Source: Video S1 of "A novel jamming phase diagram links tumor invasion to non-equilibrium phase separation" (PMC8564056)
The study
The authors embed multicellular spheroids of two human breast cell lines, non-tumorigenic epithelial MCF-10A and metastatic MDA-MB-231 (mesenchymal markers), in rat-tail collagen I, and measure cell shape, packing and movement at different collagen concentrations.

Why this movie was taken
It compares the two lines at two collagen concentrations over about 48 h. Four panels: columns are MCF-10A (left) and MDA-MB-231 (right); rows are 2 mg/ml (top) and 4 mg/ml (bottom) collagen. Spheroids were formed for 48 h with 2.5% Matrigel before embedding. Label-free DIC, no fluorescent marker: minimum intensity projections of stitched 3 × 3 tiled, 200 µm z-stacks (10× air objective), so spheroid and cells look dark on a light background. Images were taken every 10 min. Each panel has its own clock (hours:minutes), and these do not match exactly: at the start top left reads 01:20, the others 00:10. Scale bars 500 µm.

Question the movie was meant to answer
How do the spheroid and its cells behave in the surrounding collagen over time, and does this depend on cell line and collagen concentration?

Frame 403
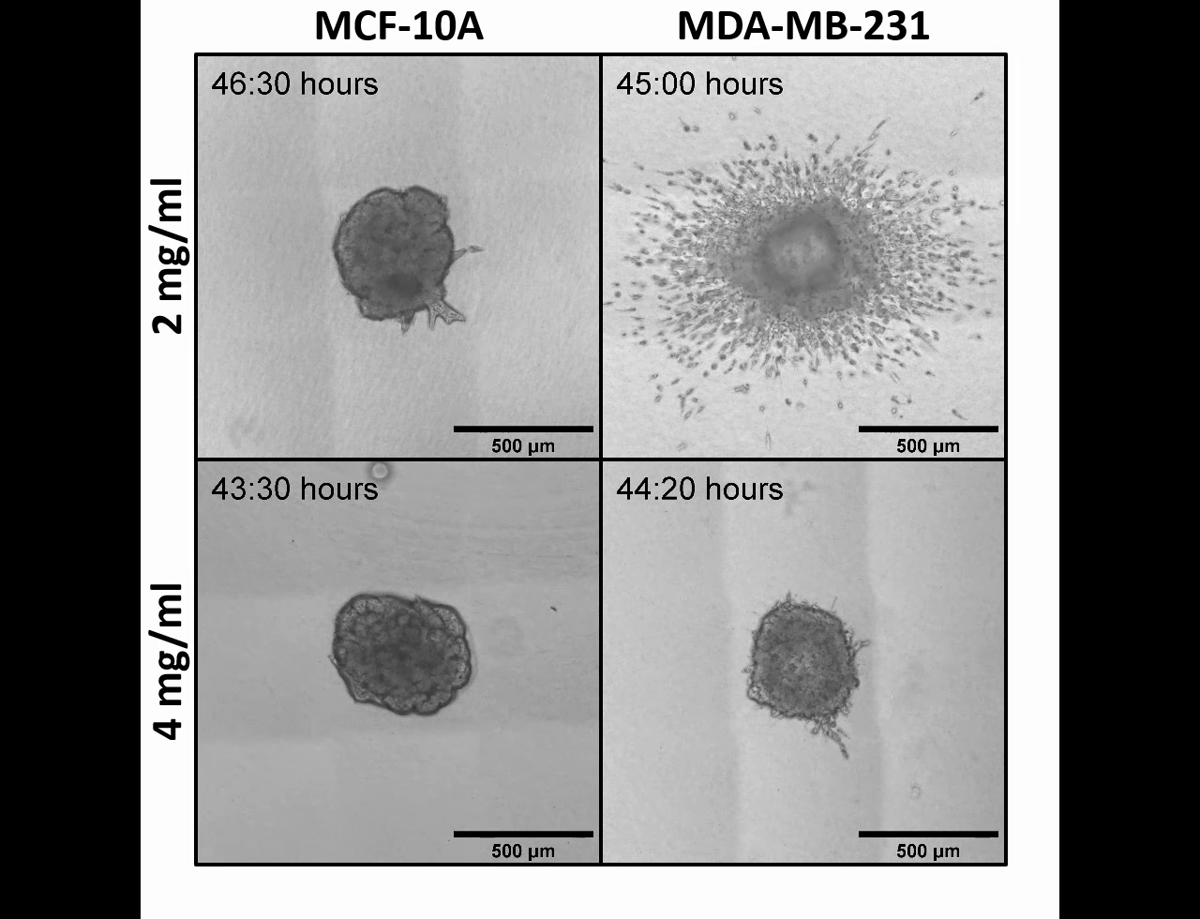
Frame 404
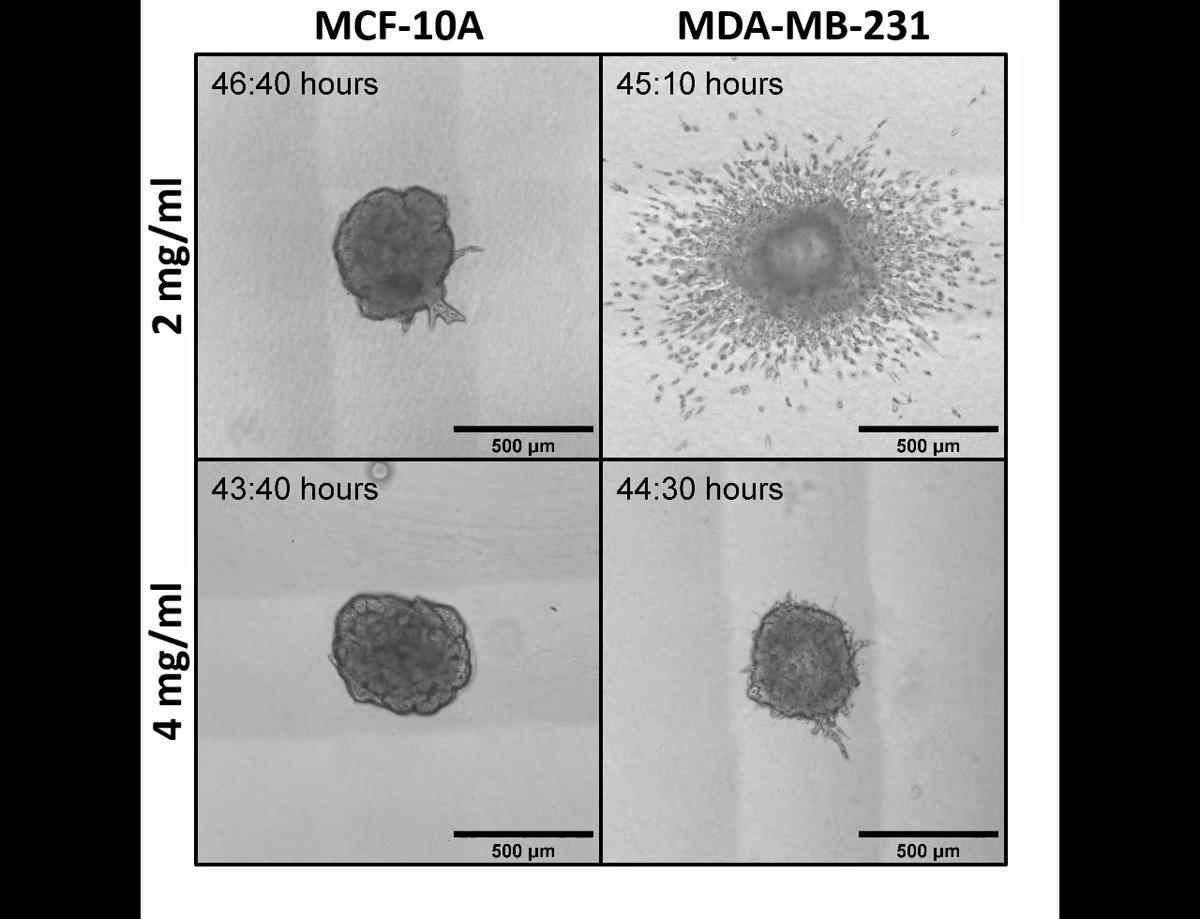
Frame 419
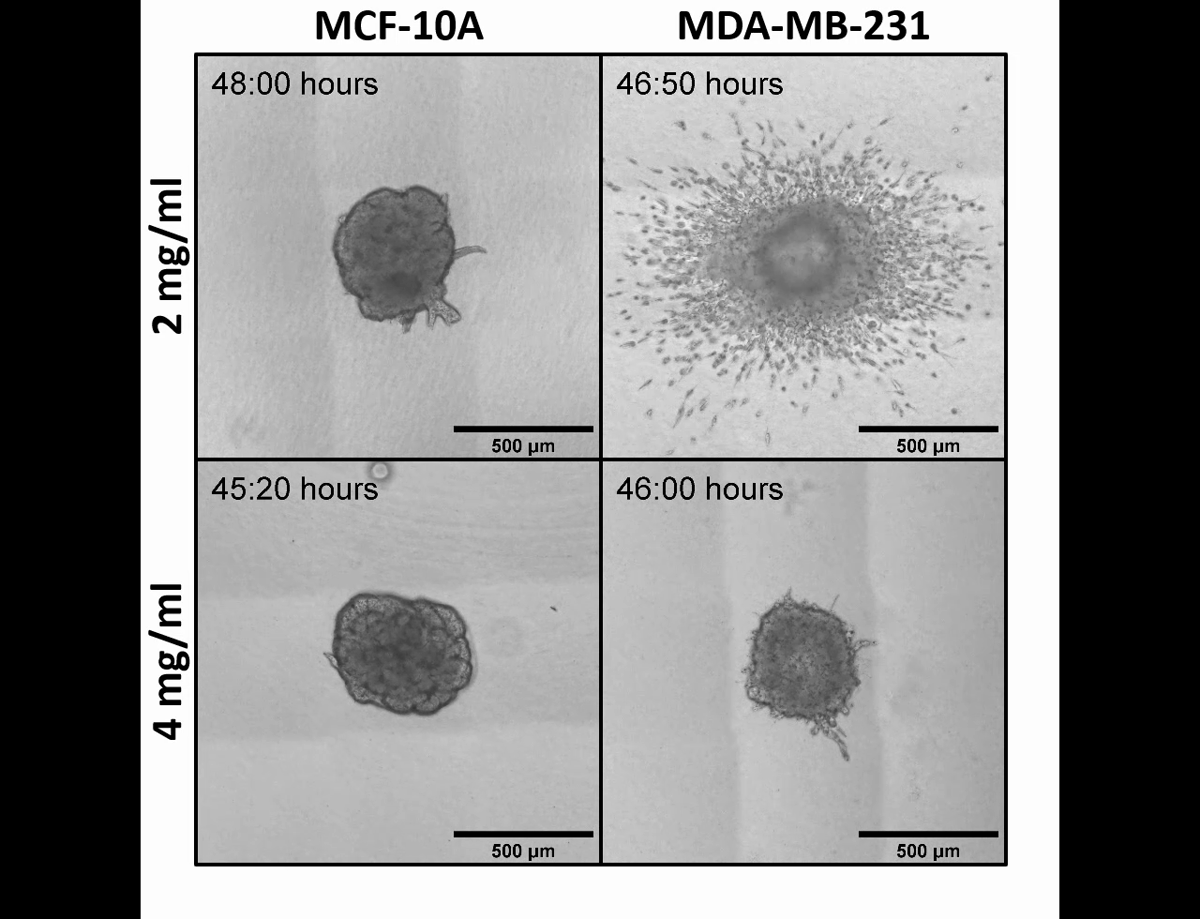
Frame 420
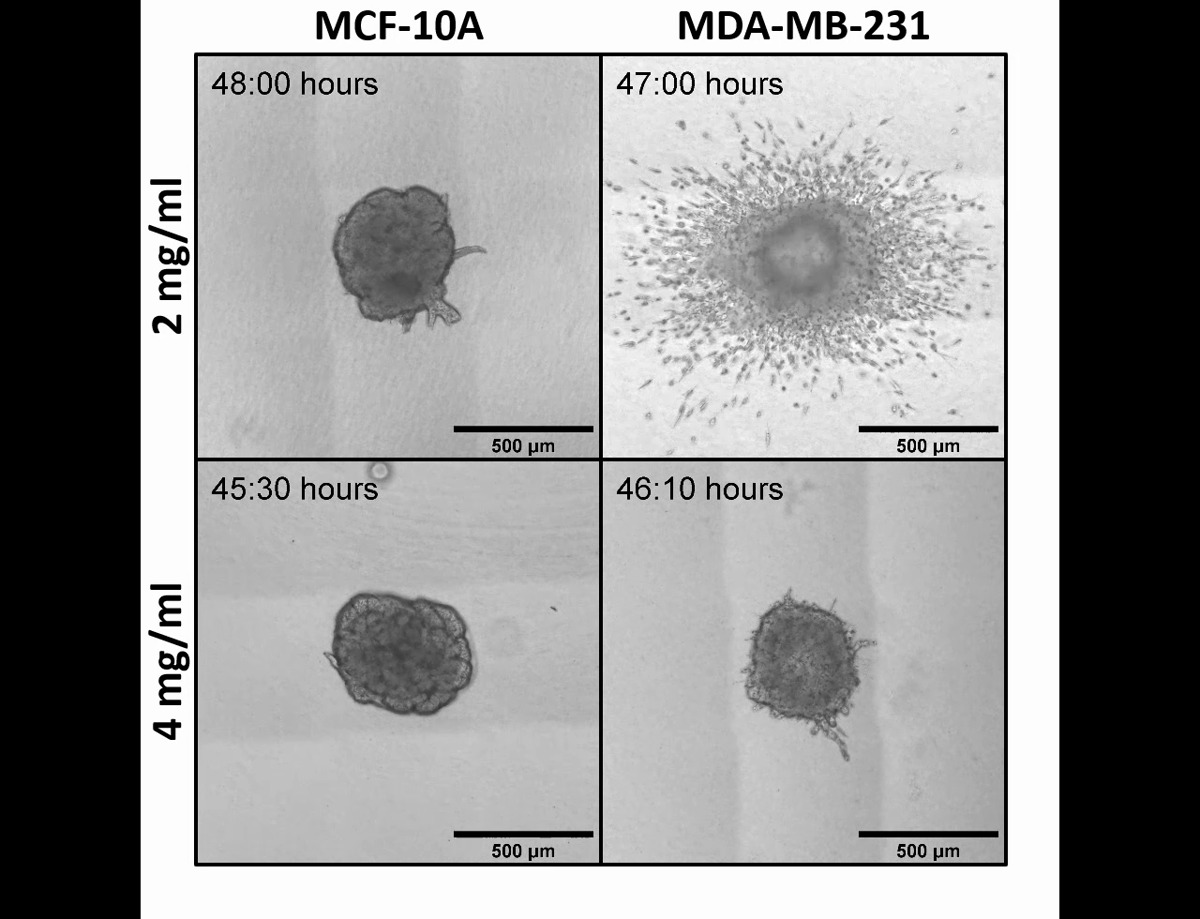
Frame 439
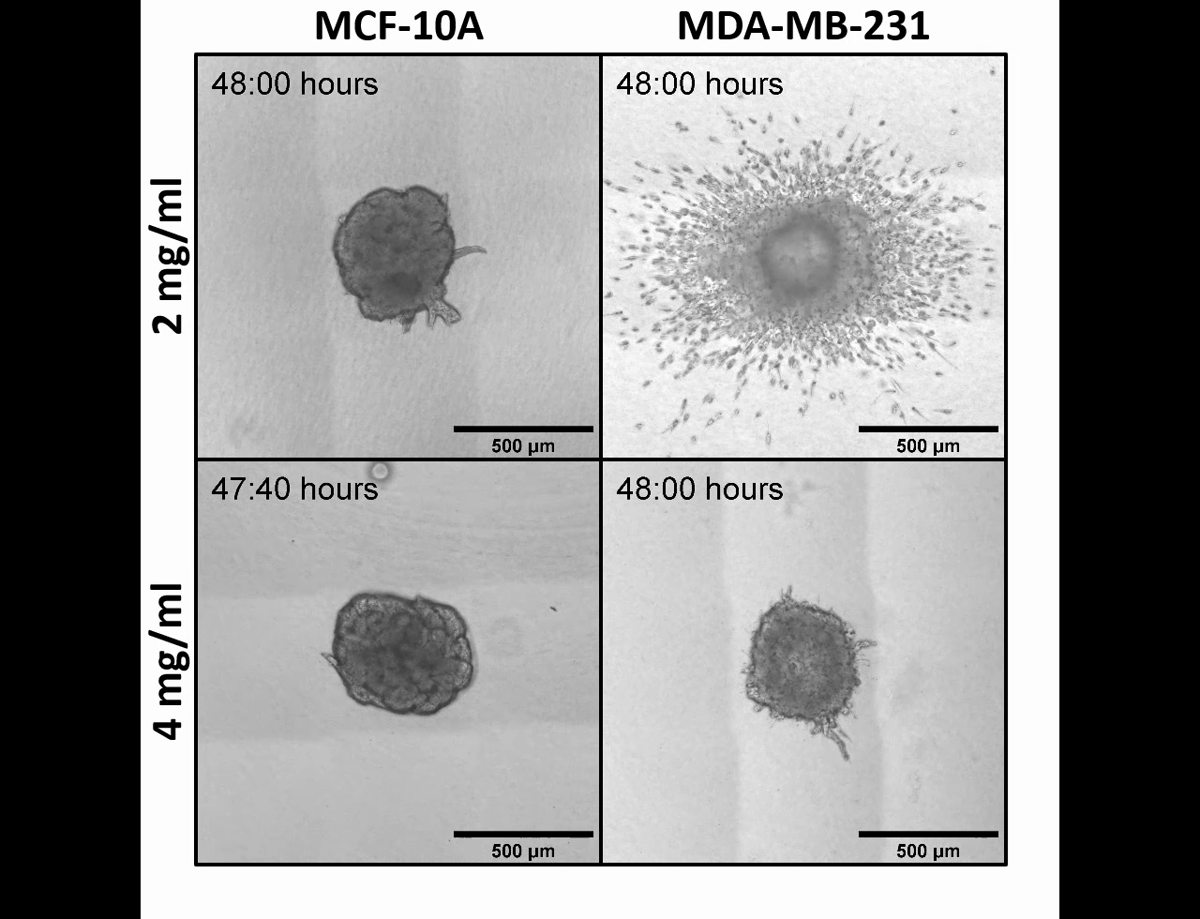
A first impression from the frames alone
Rim cells send a strand along the earlier path to the isolated body. Seen: after about 44:50 a rim bump lengthens outward and by 46:30 spans the gap of about 70 µm, then thickens into a tapering strand while the body stretches along the same line. The growth starts at the mass, not at the body. Inference: the first cell may have left an aligned or opened track, or its pull may guide followers mechanically, so an apparent escape seeds collective outgrowth. One event, and the projection cannot prove contact.

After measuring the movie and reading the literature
A strand regrows where a cell broke off
In one clump of normal breast cells in collagen, a strand grew from the same rim site where an earlier strand had snapped and met the cell left stranded in the gel; this meeting was seen once, and whether a track in the gel guided it is untested.

What cannot be tested here comes first: the films have no collagen signal and no cell labels, so the cause of the event stays open.

The event is real and was seen once. In the MCF-10A spheroid at 2 mg/ml a rim bump grows from 7 um at 44.6 h to about 40 um by 46.4 h and joins the stranded body at 46.5 h. The body stays still during most of this growth and shifts inward by a few pixels only at the end. The joined strand then thickens. The gap was about 60 um. Contact is seen in projection only.

The first reader's account is incomplete. This is the third extension from one rim site. The first, at 19-23 h, gave off a body that drifted back and bridged to the rim. The second, at 26-36 h, reached 123 um and snapped: the far part rounded up, the near part shrank into the rim, and small bumps followed. The third overlaps the second's footprint by 64%, but that figure includes the body and could be about 47% without it; the axes differ by 10-15 degrees. Same site is firm; same path is approximate.

Does an escape seed a strand? Of three MCF-10A spheroids in which I scored detached bodies, two later sent a strand from the same site and one, at 1 mg/ml, did not. In the second positive spheroid no stranded body was ahead of the strand, and the site differs by 5-6 degrees about the spheroid centre. In the main spheroid two of three strand sites grew with no earlier detached body. An escape is thus neither needed nor enough. No gel recoil was found when the second strand snapped, a weak negative.

The best-supported reading is an active rim site that extends, breaks and extends again, probably because stump or neighbouring cells remain there. Remodelled collagen may help (about 30%). Chance with radial growth is not excluded.

The source paper shows the film, and Fig. 2G appears to show the body outside the boundary; the passages read do not discuss it. Figures 1, 3 and 5 were not opened. Nearest opened work: epithelial cohorts that extend and retract in turn and align collagen tracks, and MCF-10A cells re-entering degraded zones. What is left as new is one case of a strand meeting a cell lost from the same site. Tests: collagen reflection imaging, labelled nuclei, ablation of the body, and a count over many spheroids.

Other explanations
1. Collagen track guides followers (the reader's idea): for - footprint overlap (47-64%), known microtracks and MCF-10A re-entry of degraded zones; against - 2 of 3 strand sites had no earlier detached body, axes differ by 10-15 degrees or more, 1 mg/ml gave 0 strands, no collagen image. About 30% as contributor, 10% as sole cause.
2. Stump or resident rim cells re-extend, no track needed: for - the strand splits into a body and a stump that withdraws at frames 307-308, and bumps persist there; in mmc6 the body returned to the rim before the later strand, so it may be the same cell; against - rim extension fell to 4-7 um at 43-44 h before strand 3. About 45% as main cause.
3. Pull or attraction by the isolated body: for - the body elongates beforehand and they meet; against - no background shift (weak), and in mmc6 2 mg/ml a strand grew with no body in view ahead. About 10%.
4. Chance plus radial growth: radial outgrowth at this site (2-4 degrees) also points at the body, and the final axis (4 degrees) is close to radial; chance of hitting a +/-8 degree site is 4-5% per strand, 15-20% over about four strand sites (inference). Picked after the fact; cannot be rejected, about 15%.
5. Thin pre-existing tether: none visible in frames 310-388, but one below resolution is possible.
6. Overlap in projection without contact: possible (200 um projection); the later thickening into one strand argues against it.
7. Splice or drift artefact: under 3%; the event spans many unique frames.

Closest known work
Nearest opened: PMC4499882 (passages), Sci Rep 2015: epithelial cohorts in collagen alternate extension with retraction, and tension aligns collagen into microtracks conducive to further migration. Same: strands that extend, withdraw and extend again. Different: no broken-off cell later met by a strand in the passages read.
PMC3972096 (opened, passages), PLoS One 2014: MCF-10A cells leave degraded collagen zones and move in and out of them. Same: same line, re-use of vacated matrix. Different: single cells, not a spheroid strand.
PMC8564056 (source, opened): transient dissemination at 1 mg/ml.
Not opened, abstracts only: PMC5301232, leader cells and non-invasive epithelial followers; PMC10760762, leader cells protrude along aligned fibres. Nguyen-Ngoc 2012 could not be opened.
Left as new: one event in which a rim strand meets a cell that had broken off the same site about 10 h earlier.

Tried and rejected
Results against the reading: 2 of 3 strand sites in the same spheroid had no earlier detached body; mmc6 1 mg/ml gave 0 strands after at least 2 detached bodies; strand axes differ from the earlier ones, and only 32% overlap with excursion 1; the 64% overlap is inflated by the body. In mmc6 2 mg/ml body and later strand match in image position (y 229-233 vs 228-233 px) but differ by about 5-6 degrees in angle about the spheroid centre (-22 to -26 vs -17 to -19), because the spheroid grew and shifted.
No gel displacement near the gap (control recovered); the long-interval comparison decorrelated (r 0.41-0.67) and was not used. MCF-10A 4 mg/ml: one late small spike, no re-use. MDA-MB-231 4 mg/ml: re-extension at 2 sites, one after a cell separated and returned; a different line, used only as a parallel. mmc3 is a simulation. First crop missed the strand. The mmc6 scale test printed nothing, so those distances are in px. Tests that could not be run: collagen imaging, labelled stump cells, ablation of the body, gap-only overlap.

